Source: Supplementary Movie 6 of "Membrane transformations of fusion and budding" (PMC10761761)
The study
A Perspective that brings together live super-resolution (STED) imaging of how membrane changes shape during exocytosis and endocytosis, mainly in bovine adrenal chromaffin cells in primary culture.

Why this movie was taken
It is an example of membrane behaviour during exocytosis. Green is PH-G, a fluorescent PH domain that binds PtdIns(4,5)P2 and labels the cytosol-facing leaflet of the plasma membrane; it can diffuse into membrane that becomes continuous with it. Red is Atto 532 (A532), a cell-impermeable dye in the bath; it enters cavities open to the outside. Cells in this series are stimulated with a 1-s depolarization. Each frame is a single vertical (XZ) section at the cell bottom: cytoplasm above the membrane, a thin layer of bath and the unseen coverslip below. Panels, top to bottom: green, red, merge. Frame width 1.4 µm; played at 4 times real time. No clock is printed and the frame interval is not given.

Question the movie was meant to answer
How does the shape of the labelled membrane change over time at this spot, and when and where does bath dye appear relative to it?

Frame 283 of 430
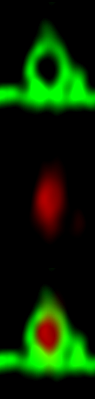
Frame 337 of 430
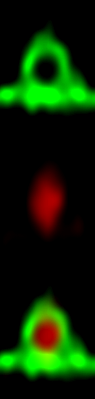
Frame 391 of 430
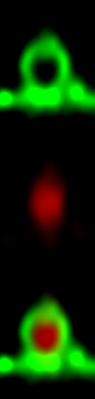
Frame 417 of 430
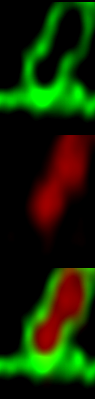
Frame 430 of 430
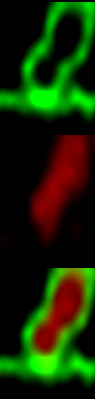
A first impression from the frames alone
A third compartment joins a long-lived Ω-like vesicle, and one PH-G outline then encloses two dye-filled lumens. The first vesicle persists from about frame 61. Between frames 405 and 417 its upper-shoulder wall is replaced by an open waist into a second A532-filled compartment, and PH-G lines both by frame 430. Earlier notes place dye filling within two or three frames at full extent, with PH-G following over about five. This fits sequential compound fusion onto an already fused vesicle. It suggests that a vesicle that has not flattened can act as a release site long after its own fusion, for which its membrane would need fusion-competent SNAREs. The fusion itself is an inference from one section.

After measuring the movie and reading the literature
A vesicle fuses onto an already fused vesicle
In one hormone-secreting adrenal cell, an open vesicle that had persisted for over 20 seconds is joined from above by a second compartment that fills with outside dye; it is the very event the authors publish as sequential compound fusion.

No SNARE marker, labelled cargo or volume imaging exists for this event, so the first reader's mechanism cannot be tested here. What can be tested is the joining itself: one event, in one vertical section of one cell.

The joining is real. A flask-shaped pocket open since about frame 61 gains a second compartment on its upper right shoulder. That area holds no dye or PH-G for the first 409 frames. The shoulder wall falls from 171 at frame 409 to 0 at 417, beyond anything in the quiet period, while dye in the new compartment rises to 135. From 417 a dye path without a green barrier links the lobes. Lower lumen dye falls by about a quarter and the two lumens end level, consistent with one cavity, although bleaching and exchange are not separated.

Three results limit the account. The movie is averaged over 8 frames, so the smooth transition is largely a filter; un-averaging suggests near-immediate filling, but the model fits poorly at frame 61. The first PH-G on the new compartment lies in the far top right corner, at frame 412, with a step about twice the largest quiet-period step; it precedes the nearer side walls by two frames. Finally, dye before PH-G is not a rule in this movie: the first vesicle shows the reverse.

Fusion of an unlabelled vesicle onto the first, followed by pore widening, remains best at about 85%. A second connection beyond the cropped top is the main rival at about 9%; label arriving round the back out of plane would look the same.

Of four other movies opened, one repeats the pattern: Movie 7, the authors' own example, with loss of preloaded cargo. Three single-vesicle movies do not, though that test is weak.

The finding is already the paper's. The supplement titles the file 'Sequential compound fusion'. Figure 4bI prints this event at 0, 5, 16, 27 and 28 s. The text describes an 8-shaped structure whose pore dilates, gives intervals of about 0.2-85 s, and infers release-site assembly on the fused vesicle; Figure 4c draws t-SNAREs there and Figure 6 repeats the model. The nearest paper opened is therefore the source itself. The original 2022 study, PMC9205584, could not be opened. Only technical details remain: averaging, dye drop and early corner PH-G.

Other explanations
1. The upper compartment was, or became, continuous with the bath or another labelled membrane outside the frame, and merged with the first Omega (about 9%). For: corner PH-G at 412, coincident with dye, well beyond quiet-period noise (largest quiet step 44.8 against 88.7), and a cropped top. Against: shoulder loss begins at 410, slightly before; dye fills as that wall opens; lower lumen dye falls to the same level. Label reaching the far side round the compartment out of plane also explains the corner; one plane cannot decide.

2. A two-lobed cavity already existed and moved into the section (about 4%). For: single plane. Against: membrane height and lower vesicle do not jump, the shoulder wall was intact until 409, and side-wall PH-G trails dye by 2 frames. Weakened as evidence because dye-first is not universal here.

3. Enlargement or budding of the first Omega (about 1%). Against: the upper dye outline appears near full size, with a waist and an incomplete PH-G coat.

4. Display or splice artefact (about 1%). Against: both channels change locally and the change lasts to the end. The 8-frame averaging distorts timing only. Frame 61, where 21 patches jump at once, does not fit a uniform filter and is unexplained, but it is not this event.

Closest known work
- PMC10761761 (opened, the source; nearest): same event, movie and conclusion, including the delay and release-site inference. What is left as new is technical only: the averaging, the dye drop and the corner PH-G.
- PMC9205584 (Ge et al., Sci. Adv. 2022; the original study): identified from a reference list, could not be opened. Its text and figures are unchecked, so even those details may be there.
- PMC11795275 (opened): sequential exocytosis in human beta cells by TIRF cargo probes; same class, without membrane outline or bath dye.
- Nemoto et al. 2001, pancreatic acini (not opened; seen as Fig. 4a): sequential dye-filled spots in much larger granules, no membrane label.
- PMC5681557 (abstract opening only): Rab5/SNAP23 granule-granule fusion in mast cells.

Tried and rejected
- My first reading of the far-corner PH-G as a noise cluster: withdrawn. Its step of 88.7 is about twice the largest quiet-period step (44.8).
- Dye-before-PH-G as proof of fusion: withdrawn. The first vesicle shows the opposite order by one frame.
- Exact raw-frame timing: weakened, because the 8-frame filter model fits poorly at frame 61.
- Hole counting as a positive control on the merged lobes: ambiguous because the top is cropped; replaced by the dye/green path test.
- Axial drift: no jump in membrane height. Drift within Y cannot be tested.
- Chance fluctuation for lower lumen dye: 126 is below every earlier 8-frame mean over about frames 150-409 (lowest 148); cause not separated.
- Original 2022 paper: could not be opened.

